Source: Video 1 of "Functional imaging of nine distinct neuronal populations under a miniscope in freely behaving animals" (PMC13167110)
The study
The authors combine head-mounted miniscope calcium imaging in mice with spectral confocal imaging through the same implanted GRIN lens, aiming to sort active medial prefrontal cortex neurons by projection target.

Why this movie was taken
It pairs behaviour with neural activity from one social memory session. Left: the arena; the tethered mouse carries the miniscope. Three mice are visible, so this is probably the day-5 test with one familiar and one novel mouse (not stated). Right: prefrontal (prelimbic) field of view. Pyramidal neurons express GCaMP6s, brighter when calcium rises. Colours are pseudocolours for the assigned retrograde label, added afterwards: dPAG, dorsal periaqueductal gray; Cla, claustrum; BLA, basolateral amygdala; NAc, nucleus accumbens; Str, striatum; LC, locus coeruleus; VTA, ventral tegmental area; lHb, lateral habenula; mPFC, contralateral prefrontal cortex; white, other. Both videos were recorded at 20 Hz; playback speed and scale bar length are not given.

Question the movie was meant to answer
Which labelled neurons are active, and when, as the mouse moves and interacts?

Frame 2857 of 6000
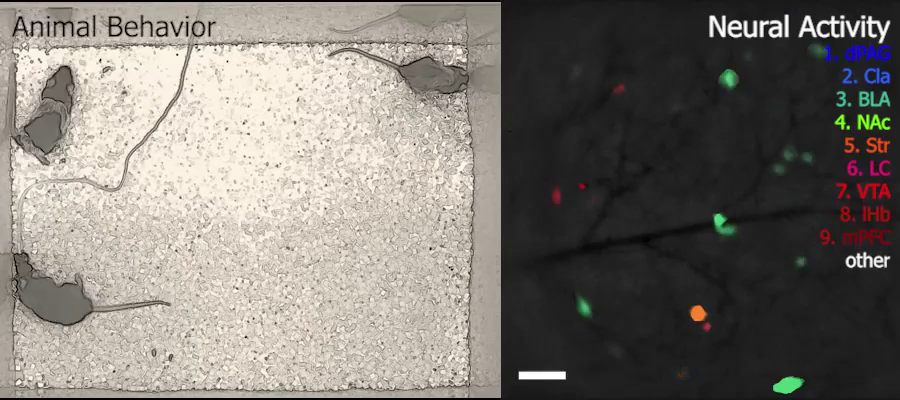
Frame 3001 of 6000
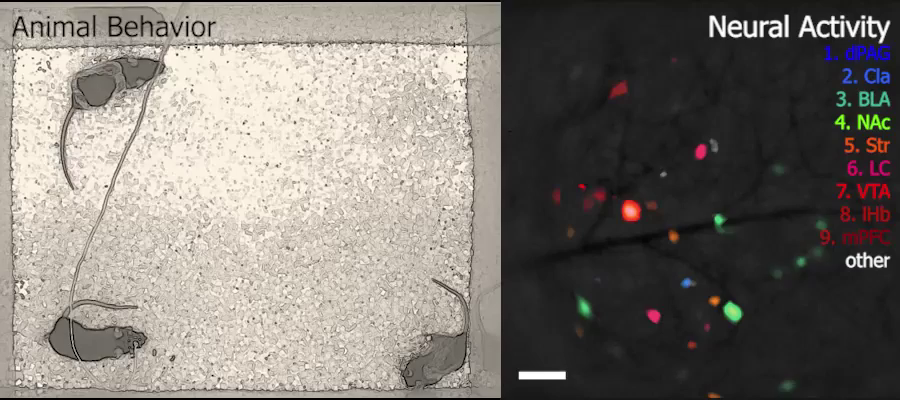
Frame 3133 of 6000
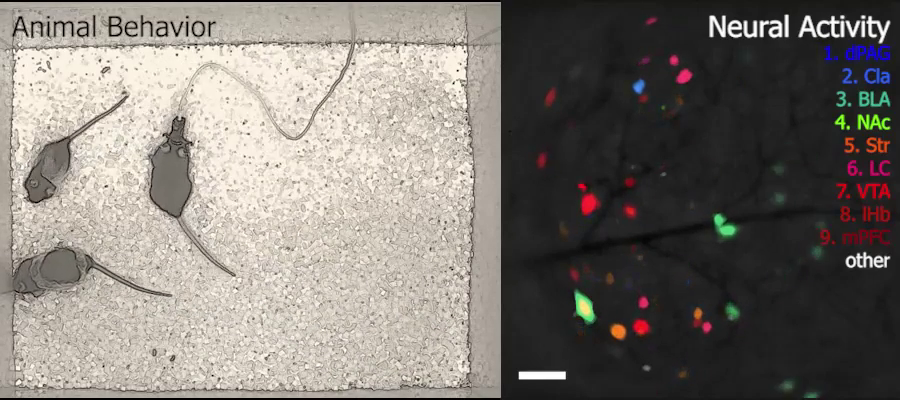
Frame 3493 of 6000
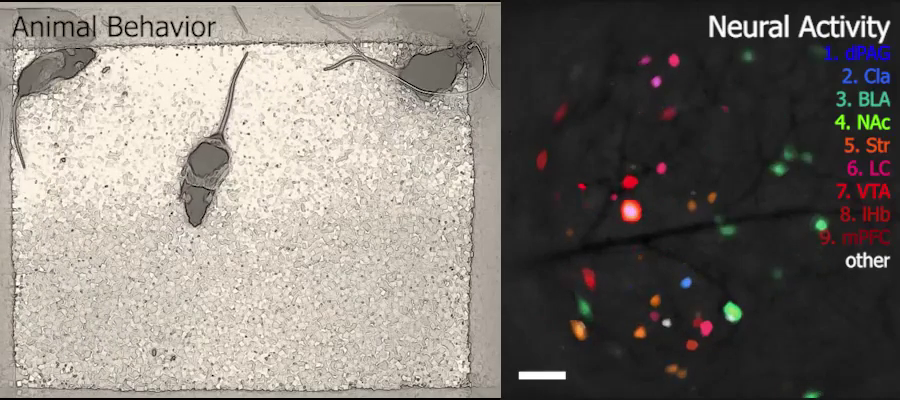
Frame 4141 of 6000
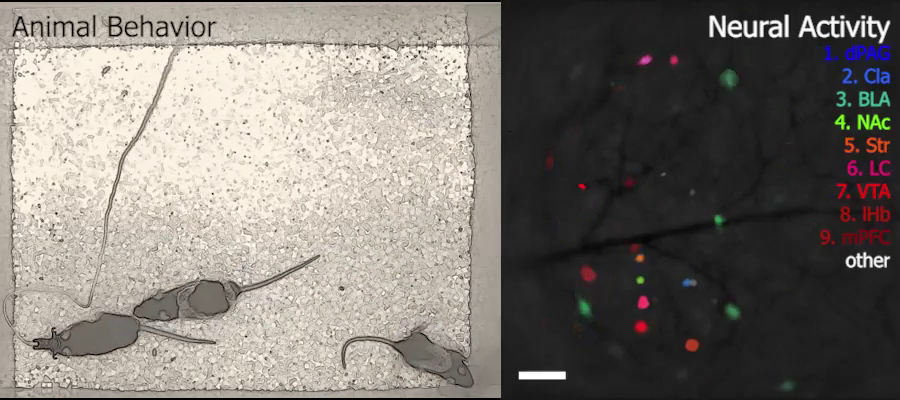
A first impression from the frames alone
A small rest ensemble spans two projection classes and lights when most other cells go dark. Frames: the edge BLA-assigned cell and an Str-assigned cell are bright together when few other cells are lit, in different settings (still at a wall, frame 2857; crowded corner, 3251 and 3593; near-solitary wall, 3764). Earlier measurement: the BLA-assigned cell is lit in 87% of the slowest fifth of moments against 40% of the fastest, and the Str-assigned cell in 69% against 19%. This is opposite to the population. Known: some frontal neurons in mice fire during inactivity. Inference: the pair may belong to a functional group defined by immobility or low arousal and cutting across output target. It is visible in both social and solitary pauses, so contact is not required.

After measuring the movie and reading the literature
Two prefrontal cells switch on during long pauses
In one mouse and one session, 2 of 107 measured prefrontal spots, far apart and coloured as different projection types, were lit together for nearly the whole of 7 of 11 pauses while most other cells were dim.

What could not be tested comes first: this is one mouse and one session, with no second movie, no raw traces, no solitary recording and no measure of arousal.

As the mouse moves among two others, most active prelimbic neurons brighten. Two cells do the reverse: one in the amygdala colour at the lower edge of the field, one in the striatal colour inside the lower cluster. I re-measured 107 ROI peaks and tracked the tethered animal.

The observation holds. These are the two somata most negatively related to speed (-0.51, -0.46), while the lit fraction of the rest rises with speed (+0.53). Both are lit in 73% of slow samples, and in nearly the whole of 7 of 11 slow bouts. Four bouts do not fit, and in the last third the pair is usually off when slow (0.27 and 0.33). The third cell is not predictable from movement.

Artefacts explain it poorly. The displayed background is constant, a neighbouring edge cell has opposite tuning, and the striatal cell's neighbours do not follow it. Clipping hides amplitude. Raw brain motion cannot be read, because the background appears static.

The interpretation is partly supported. Tuning remains after removing position and is similar with or without contact. After a cross-validated model of speed, body change, contact, position and time, the pair still correlates at 0.47; only 2 of 5540 distant pairs are as high. That passes the first reader's test. But the coupling is equally present while the mouse moves (0.44-0.45), only 60% of jointly lit samples are slow, and a simpler model ranked 49 pairs as high. So 'defined by immobility' is too strong, two cells are not an ensemble, and an unscored behaviour such as grooming or posture could drive both. Activity follows slowing; no cause is shown.

The class-crossing claim rests on colours. The paper contradicts itself on whether the teal class is amygdala or claustrum, though both differ from striatum.

The source paper plots a Non-Active category fed by several projection classes, but no pair or coupling. The nearest independent paper opened, PMC5576488, links a subset of rat prefrontal units to immobility. What remains new is the particular pair in spontaneous pauses. Verdict: a real pause-related pair, a new case of a known kind.

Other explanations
1. Display scaling or global background subtraction (about 3%). For: traces clip at a ceiling (about 44% of lit samples within 5% of it). Against: the displayed background is nearly constant (32.5-33.0), neighbours do not rise, and 9 of 107 peaks at most invert.

2. Edge or motion artefact (about 7%). For: the BLA-coloured cell is on the lower field edge, and the shown background appears static, so raw motion or focus shift cannot be read. Against: adjacent edge cells 52 and 26 have tuning +0.27 and +0.12 and do not follow it (-0.15, -0.14); the Str partner is interior and its 6 nearest peaks correlate -0.08 to -0.27 with it.

3. Two independent cells that follow the same unmeasured behaviour (about 55%; fits the observation, denies coupling). For: much of the raw correlation is shared speed, sampling is every 10 frames, and grooming, head posture or pause depth were not scored. Against: residual 0.47 after the richer movement model, 2 of 5540 distant pairs as high.

4. Social contact or place (about 5%). Against: contact split and position regression.

5. Wrong or inconsistent projection label. The source contradicts itself on the teal class: Fig 4 legend and Fig 1i make class 3 (T-Sapphire) claustrum and class 2 BLA, whereas Fig 3-supp 1 and the video legend make class 3 BLA. The edge cell may be BLA- or claustrum-projecting; either way its colour differs from the Str cell. The paper also calls subtype-behaviour differences qualitative.

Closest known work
PMC13167110 (source, opened): inactivity-modulated cells of several projection classes, in aggregate. Left as new: a specific pair, its coupling, and pauses within the three-mouse test.

PMC5576488 (nearest opened independent paper; passages): rats; prefrontal units excited in ripples that carry immobility representations share task activity with hippocampal immobility cells, peaking at reward-well entry. Same: a subset of frontal cells tied to immobility. Differs: rat, reward wells, ripples, no projection labels. Left as new: spontaneous pauses in a social arena, and two cells of differing assigned projection.

PMC11934222 (opened, passages): anticorrelated frontal pairs in nonREM sleep in rats; different state.

PMC5077087 (opened, but my search words found nothing; title only): freezing-related suppression of rat mPFC firing; resembles the population direction only.

Not opened, listings only: PMC11888377 (distinct prelimbic ensembles for execution and inhibition, rats, operant); PMC8277349 (functional ensembles and variability within projection-defined dmPFC populations).

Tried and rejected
Display rescaling: rejected (constant background). Edge artefact: unlikely (edge neighbours differ). Neighbour leak into the Str cell: rejected. Place or wall coding: rejected by partial correlations. Contact dependence: rejected by the blob split. Repeated frames in the neural panel: none found. Third cell as a full member: not supported. Larger rest ensemble among the 9 negatively tuned peaks: not supported. Activity leading the stop: not seen at 10-frame resolution. Immobility as the sole basis of coupling: contradicted by residual correlation while moving (0.44-0.45). The measure finds 41 positively tuned peaks, so it is not blind to the usual direction. A background-shift estimate was uninformative because the background appears static.

